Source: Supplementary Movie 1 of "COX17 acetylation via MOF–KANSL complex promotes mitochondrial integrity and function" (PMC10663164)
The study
The authors ask what the lysine acetyltransferase MOF and its KANSL complex partners do for mitochondria. They use primary mouse embryonic fibroblasts (MEFs) from E13.5 embryos, in which 4-hydroxytamoxifen (4-OHT) for 4 days deletes floxed Mof if the cells carry Cre-ERT2.

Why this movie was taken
It is the control (MOF-iWT) of a pair; the companion film shows Mof knockout cells. Control cells are floxed littermate MEFs without Cre-ERT2, also given 4-OHT, so they keep MOF. Cells were transduced with mitochondrially targeted GFP (MTS-GFP, green) and nuclear RFP (NLS-RFP); only green is evident in the first and last frames. Imaging was live, on a spinning disk microscope at low laser power, with Z-stacks; whether this film is a projection or one plane is not stated. Single panel, 56 frames, scale bar 10 µm. The printed clock runs from 0000 to 09:10; its units are not stated, and 10 s (min:s) or 10 min (h:min) per frame would both fit.

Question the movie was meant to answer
What do the mitochondria of a control cell look like, and how do their shape and arrangement behave over time?

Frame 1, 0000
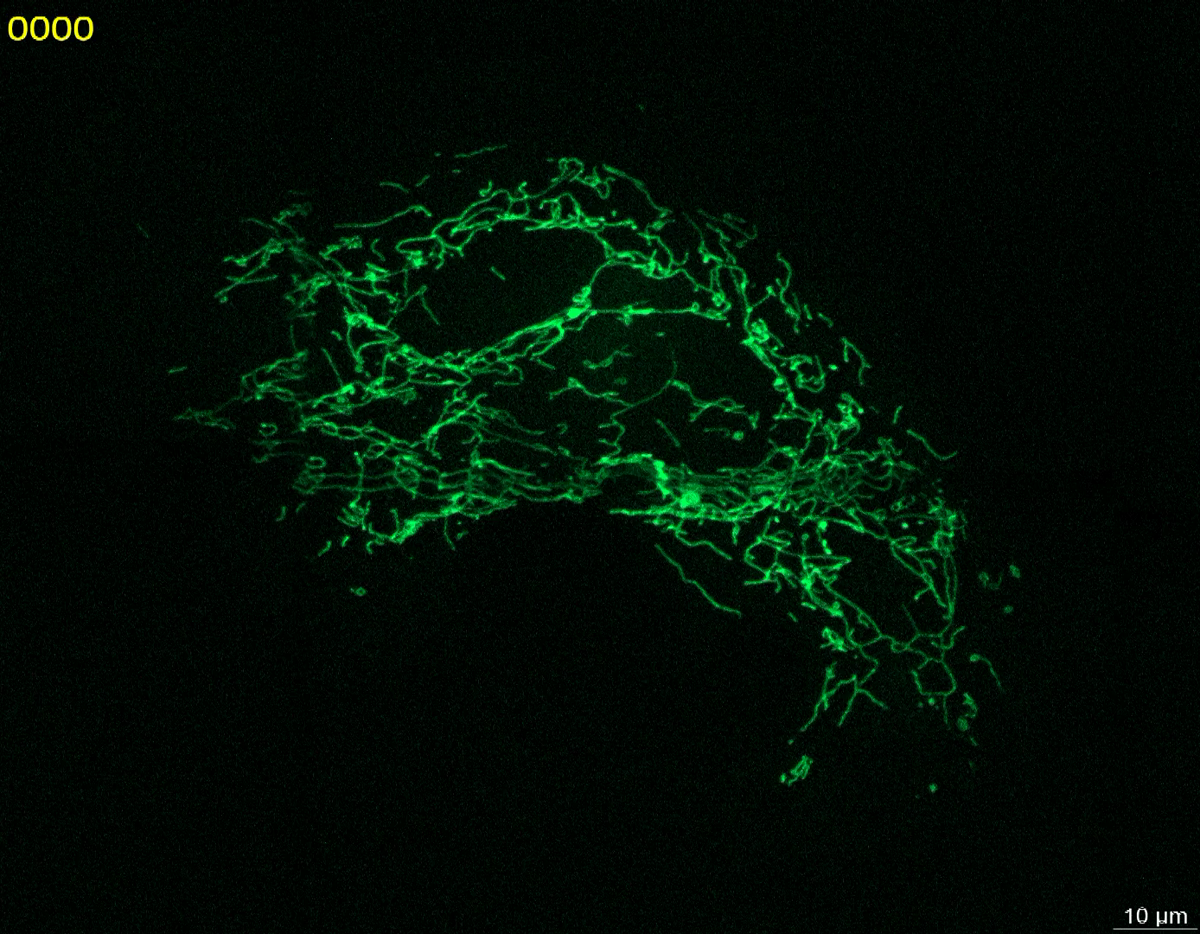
This is the mitochondrial population of what looks like one spread fibroblast that still has MOF. MTS-GFP is imported into the matrix, so it traces the shape of each mitochondrion. In mammalian cells generally, mitofusins and OPA1 fuse mitochondria, DRP1 divides them, and motors carry them along microtubules. Their shape reflects the balance of these activities and often shifts toward fragments when respiration or inner-membrane organisation fails. The companion film tests whether losing MOF disturbs this state; this cell sets the baseline and controls for 4-OHT.

The balance here favours elongation. Most mitochondria are thin, smooth tubules, many several micrometres long and some more than 10 µm, with apparent branches and loops, though crossings can mimic junctions. Tubules run nearly parallel along the concave cell edge, probably following microtubules, and spread into looser networks toward the ends of the cell. They also wrap around two large cleared regions. A faint diffuse haze, roughly 18 µm across, surrounds the inner end of the mitochondrial strand between them, so a single nucleus may lie there and reach partly into both; thick cytoplasm could give the same glow, and without visible NLS-RFP I cannot decide. Short rods, dots and small rings lie mostly at the periphery, so a minority is separate from the network. A single frame cannot show whether these pieces were recently divided, or how fast the network remodels.

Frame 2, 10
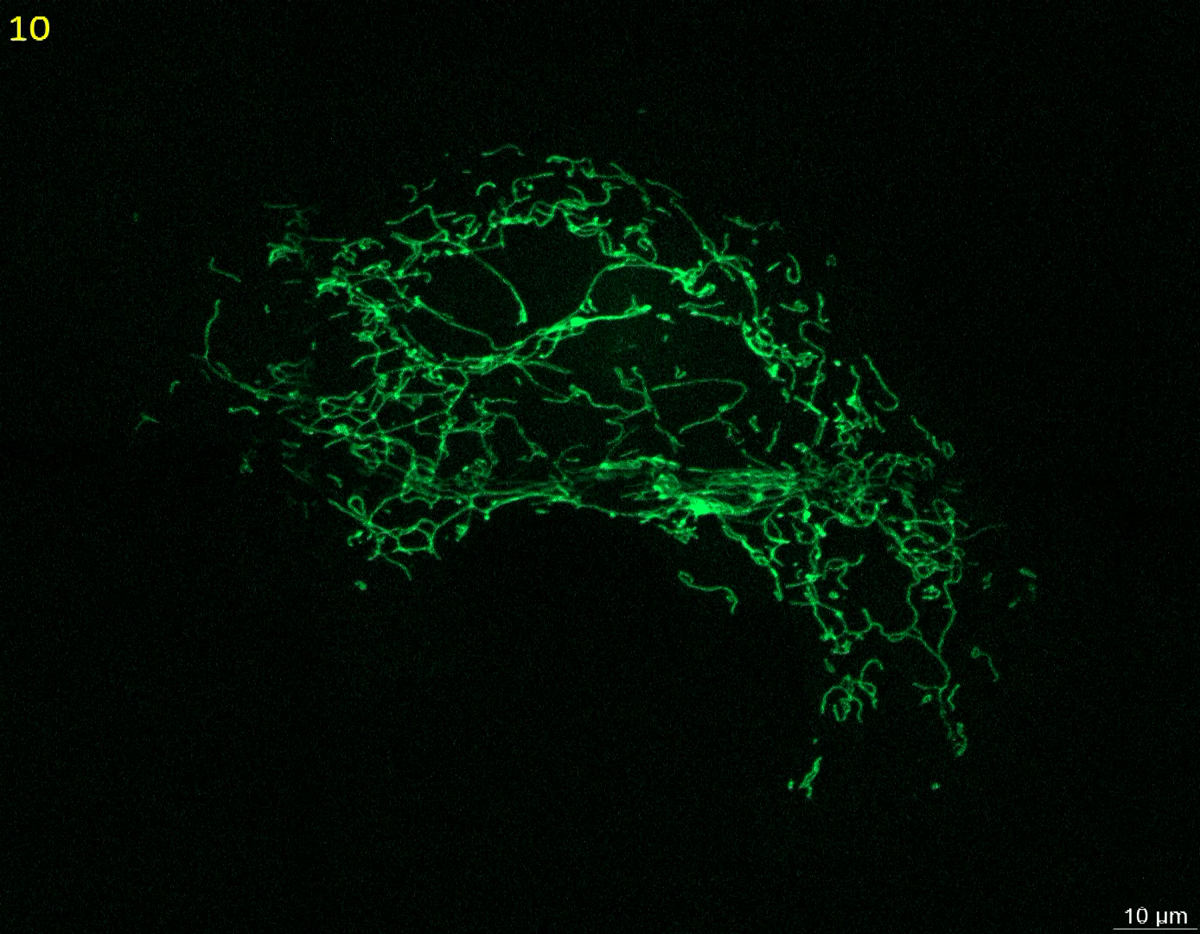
The control cell keeps an elongated mitochondrial population while moving almost every member of it. The broad layout persists, including the strand between the two cleared regions and the dense bundle along the concave edge, but few individual tubules can be matched. Change this extensive fits a 10 min step better than 10 s, so the clock probably reads h:min.

A tubule of roughly 12 µm now reaches into the upper cleared region and ends in a swollen tip, as expected of motor-driven extension along a microtubule, and a hairpin tubule crosses the lower one. If either region holds a nucleus, these probably pass above or below it. The bridge over the lower region, continuous before, now stops at a free end with small pieces beyond. Division, retraction or loss of focus could each explain this. Outside the bundle, a long straight tubule looks shorter and hooked. Such breaks have not shifted the population toward fragments, so fusion probably keeps pace with fission.

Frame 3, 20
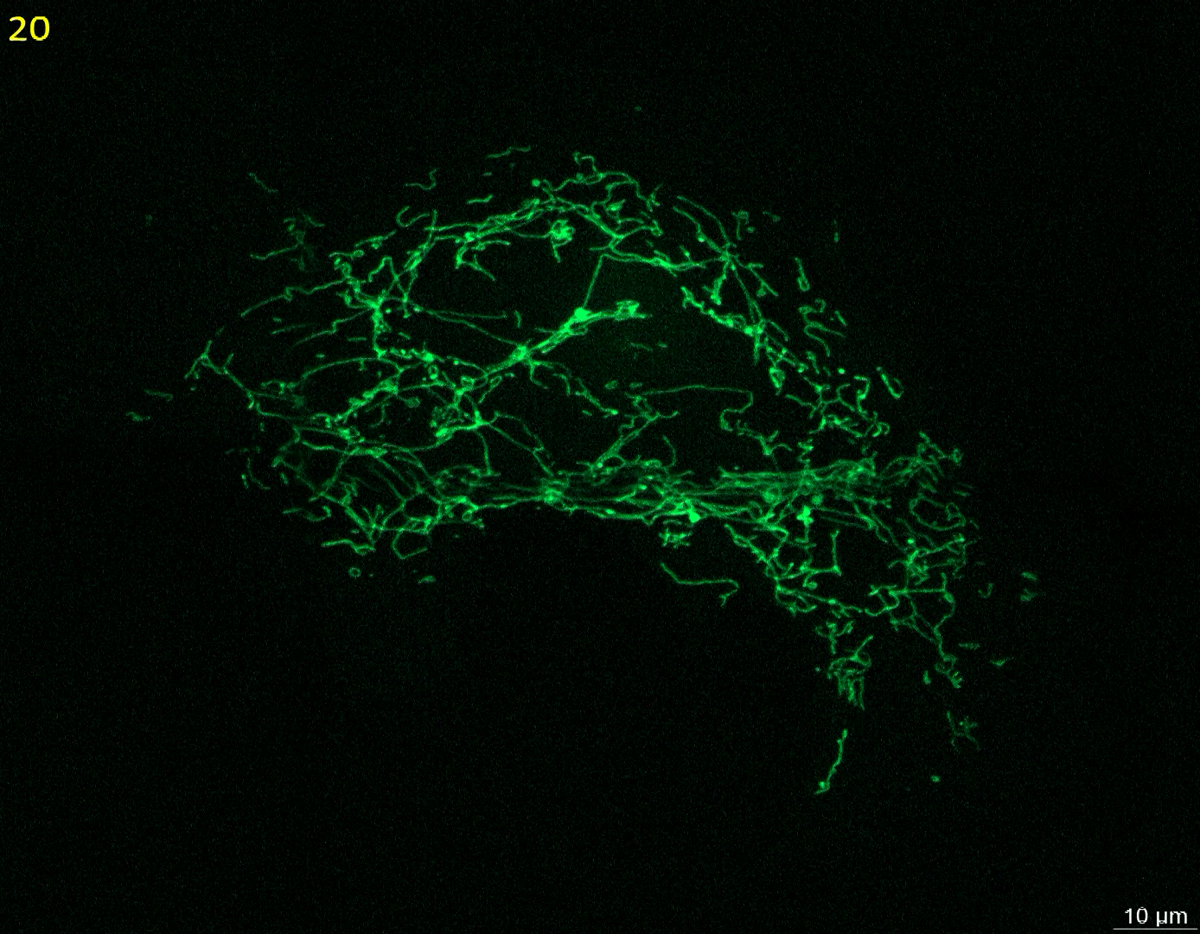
The mitochondria keep their elongated state while the cell moves and pulls individual tubules. The curved link between the central strand and the upper band is now a thin, straight tubule meeting the band at a sharp corner. It looks pulled taut, probably by motors or by movement of its attachments, though a new tubule in the same place is possible. Along the upper rim, curly tubules have given way to straighter, aligned ones, suggesting renewed alignment along microtubules.

The tubule with the swollen tip no longer reaches into the upper cleared region, but a piece under 2 µm long remains almost where its tip lay. That favours breakage of the shaft over simple retraction. A thin tubule of about 11 µm now enters the same region from the left and ends freely just short of this piece. The hairpin over the lower region apparently persists, with its far arm now kinked toward the concave-edge bundle. The bridge gap also persists, its free end now clumped, which makes a brief loss of focus less likely. The isolated tubule outside the bundle has straightened and looks longer again, so its earlier shortening was probably bending rather than division.

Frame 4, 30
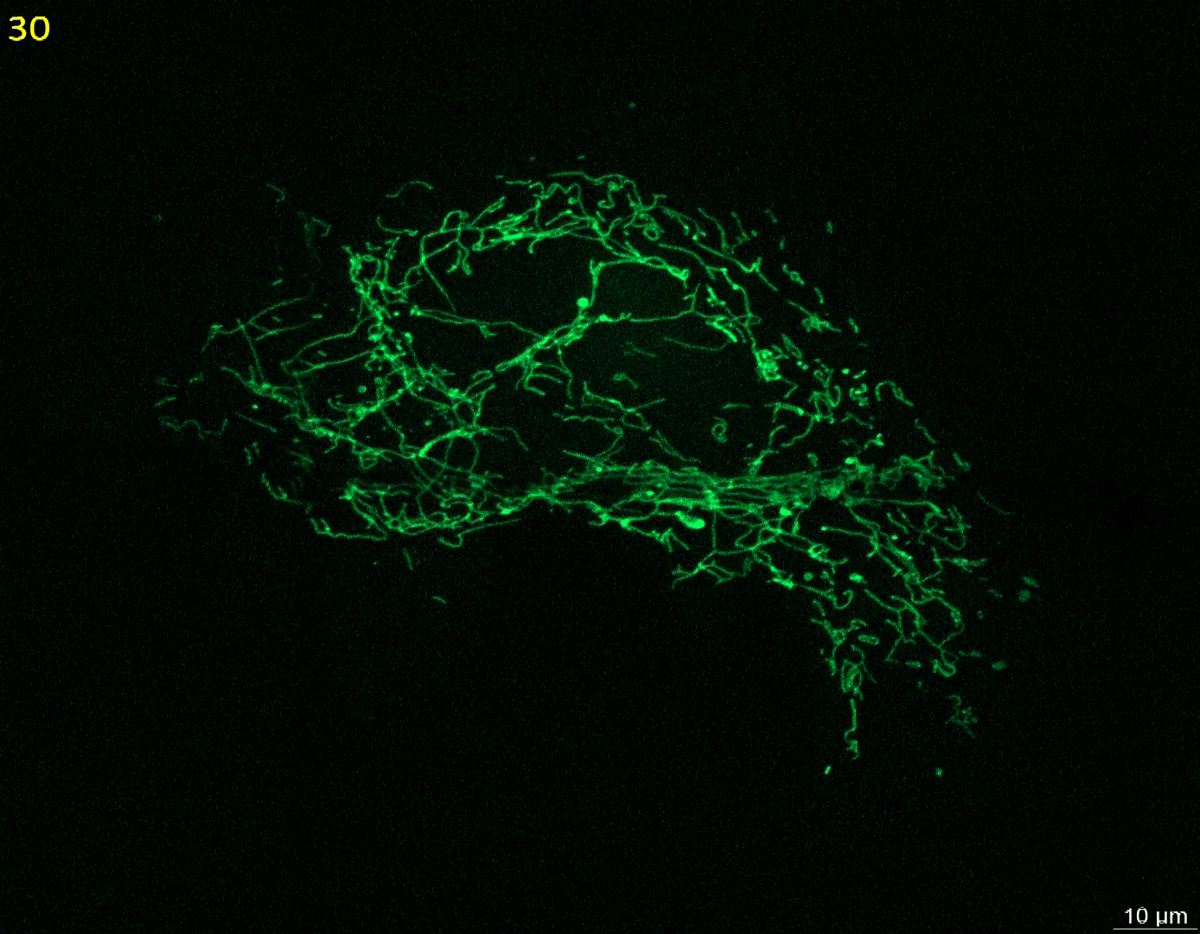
The cell re-establishes mitochondrial continuity across its cleared centre, so the broken bridge was not a lasting loss. The clumped free end of the central strand has given way to a thin tubule of roughly 10 µm that reaches the band on the far side. Motors probably drew the clumped material out along a microtubule, perhaps followed by fusion with the band, although an end-to-end contact would look the same. The link to the upper band also persists, now thicker and bent, with a round swollen body beside it, possibly a local matrix swelling or a coiled tubule.

Elsewhere continuity decreases: the hairpin over the lower region is no longer recognisable, and short tubules and a small ring lie there instead. Fission could produce these, but movement or retraction of the hairpin is equally possible. The isolated tubule outside the bundle is also gone from its place, and a branched group now joins the bundle nearby. With long tubules still dominant, individual connections appear transient while the elongated state holds.

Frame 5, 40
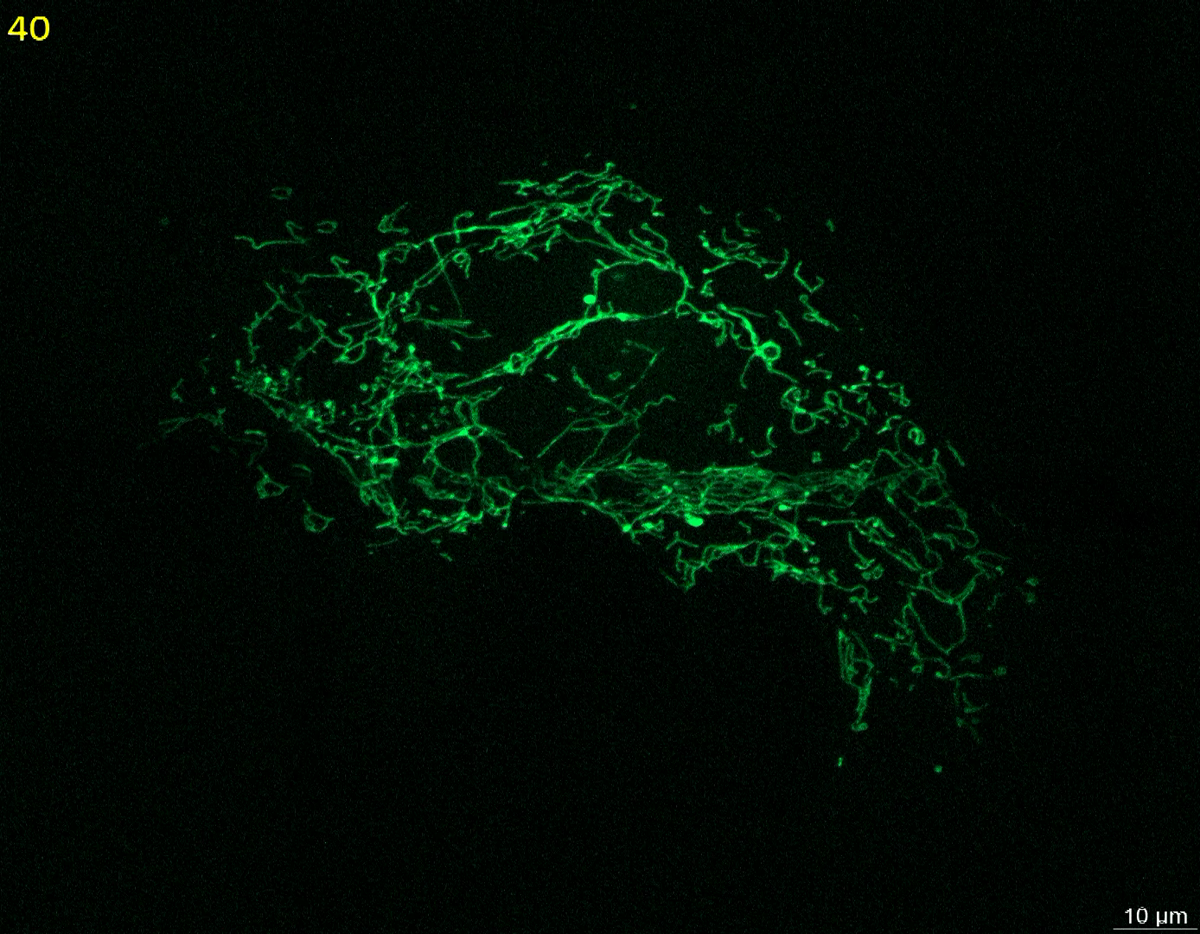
The cell consolidates its central mitochondria into a tighter strand and keeps both of the strand's links. The bridge to the far side persists, though thin and dim along part of its length. The upper band now curves down to meet it, so tubules enclose an oval space about 12 µm long. Motor-driven extension followed by fusion could close this loop, but contact would look the same. The swollen body beside the link also persists as a smooth, compact object, which favours a matrix swelling over a loose coil.

The strand loses most of its side branches, and the tubule joining it to the opposite side across the upper region is reduced to shorter pieces on that side. Fission or retraction could explain this. Several straight tubules now cross the lower region obliquely, probably along microtubules. Dots and short pieces are conspicuous at the end of the cell left of the strand, but long tubules still dominate, so this looks like local remodelling rather than general fragmentation.

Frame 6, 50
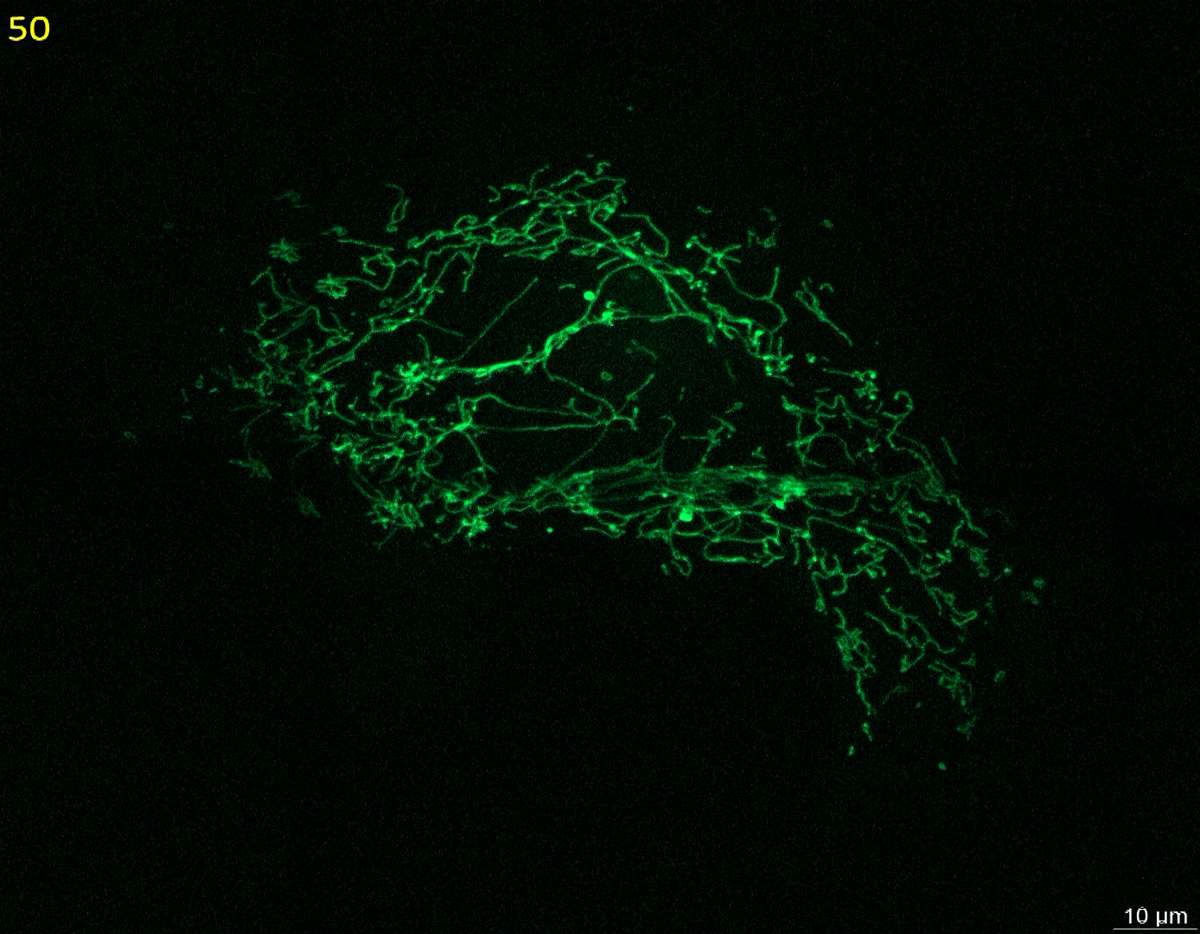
The cell spins long mitochondria across its lower cleared region and joins areas that were separate. The central strand sends down a thin tubule of about 11 µm, which meets two long tubules from the left-hand node and a faint one rising from the concave-edge bundle. The short oblique pieces seen here before were probably drawn out by motors along microtubules and then fused, though overlap would look the same. Another straight tubule, about 14 µm long, now leaves the strand into the upper region.

The bridge and the oval enclosure persist, now angular as if under tension, and so does the swollen body, now rounder. A faint diffuse haze lies on both sides of the bridge, so the bridge may cross over the nucleus. The small ring there has scarcely moved, suggesting weak coupling to motors.

At the left end, the dots have largely given way to clustered, curly tubules, supporting local, reversible remodelling.

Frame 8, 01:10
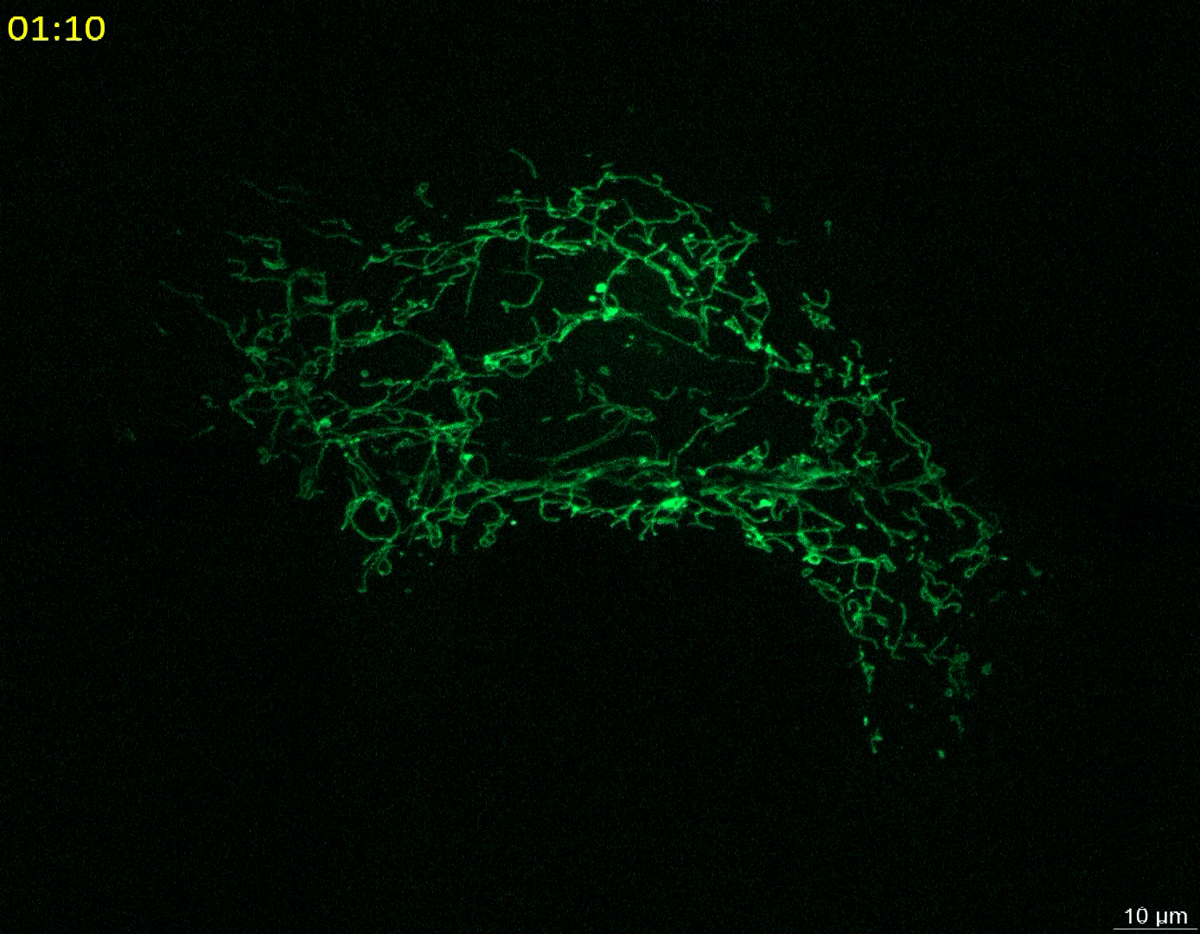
The control cell takes apart several long-range links within 20 min of clock time, showing how briefly individual connections last. The straight tubule leaving the central strand first reaches the upper band, then is lost. A hooked tubule now hangs from that band, so its strand end may have detached and recoiled, though fission or replacement is possible. The long tubules from the left-hand node across the lower region also thin and disappear, leaving mostly oblique tubules near the concave-edge bundle, itself sparser and interrupted. The joins described at clock 50 were therefore transient or only overlaps.

The bridge now runs farther, as a thin, partly faint line of about 17 µm, probably pulled out or reattached. The swollen body persists with a smaller sphere beside it, possibly budded from it or a separate swelling. The ring remains almost stationary.

Mitochondria thin out toward the tail tip, while the opposite end holds branched tubules and large loops, so transport may be redistributing them without general fragmentation.

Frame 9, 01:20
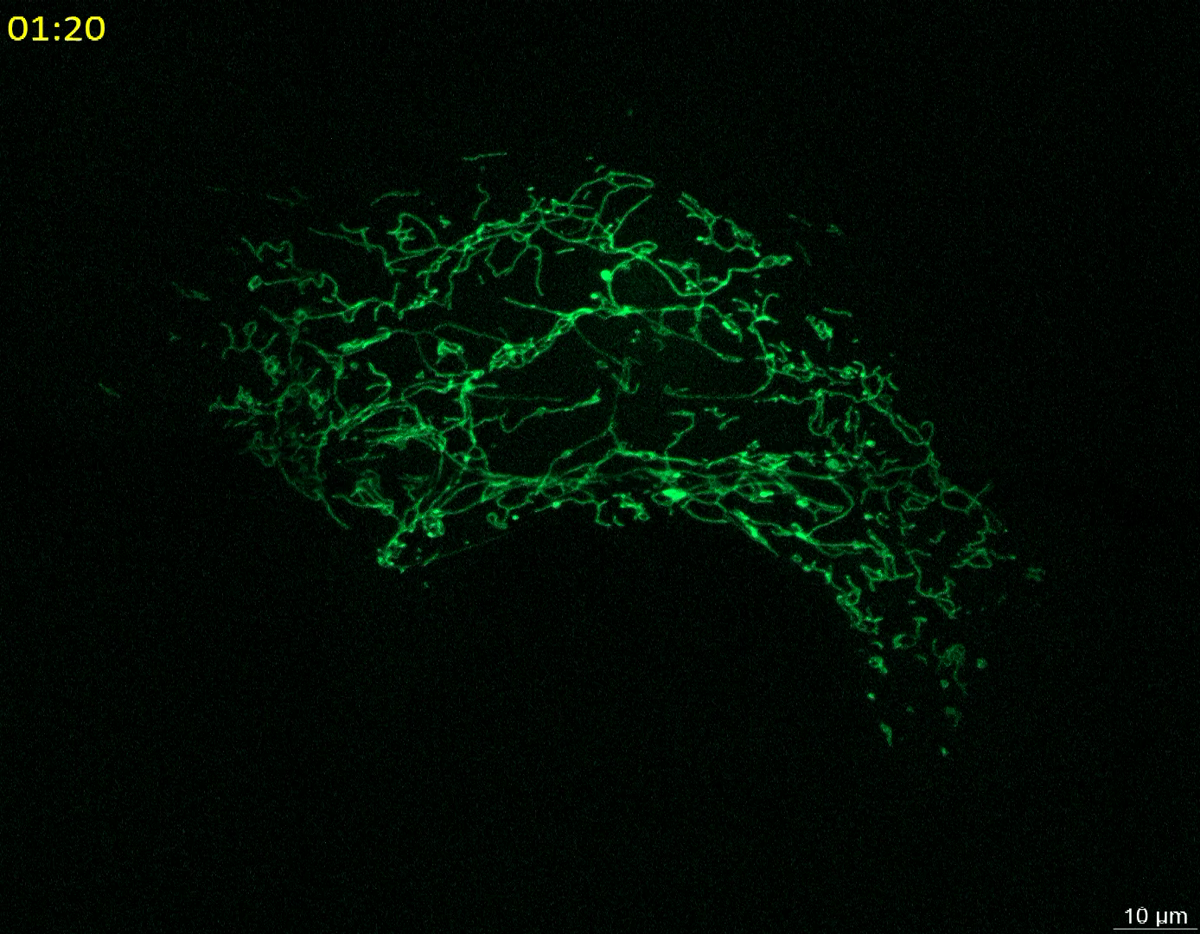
The cell rebuilds long links across its lower cleared region in one clock step, so the losses seen at 01:10 were again temporary. Two tubules, one of them faint, reach in from the left-hand node. A thin tubule descends from the central strand, and another rises from the concave-edge bundle almost to meet it. Such thin, straight extensions suggest motor pulling along microtubules, and similar routes recur although the tubules themselves do not persist.

The bridge has become shorter and ends in a thickened tip, while a faint tubule of about 14 µm points inward from the far side. The bridge may have divided or pulled apart, but a new horizontal branch joins, or overlaps, the far-side band, so the crossing survives. The swollen body now appears to lie on the link itself, suggesting a swelling within a continuous tubule.

At the lower left corner, large loops have given way to tubules converging on one point, with an extremely thin thread along the concave edge, probably a stretched mitochondrion.

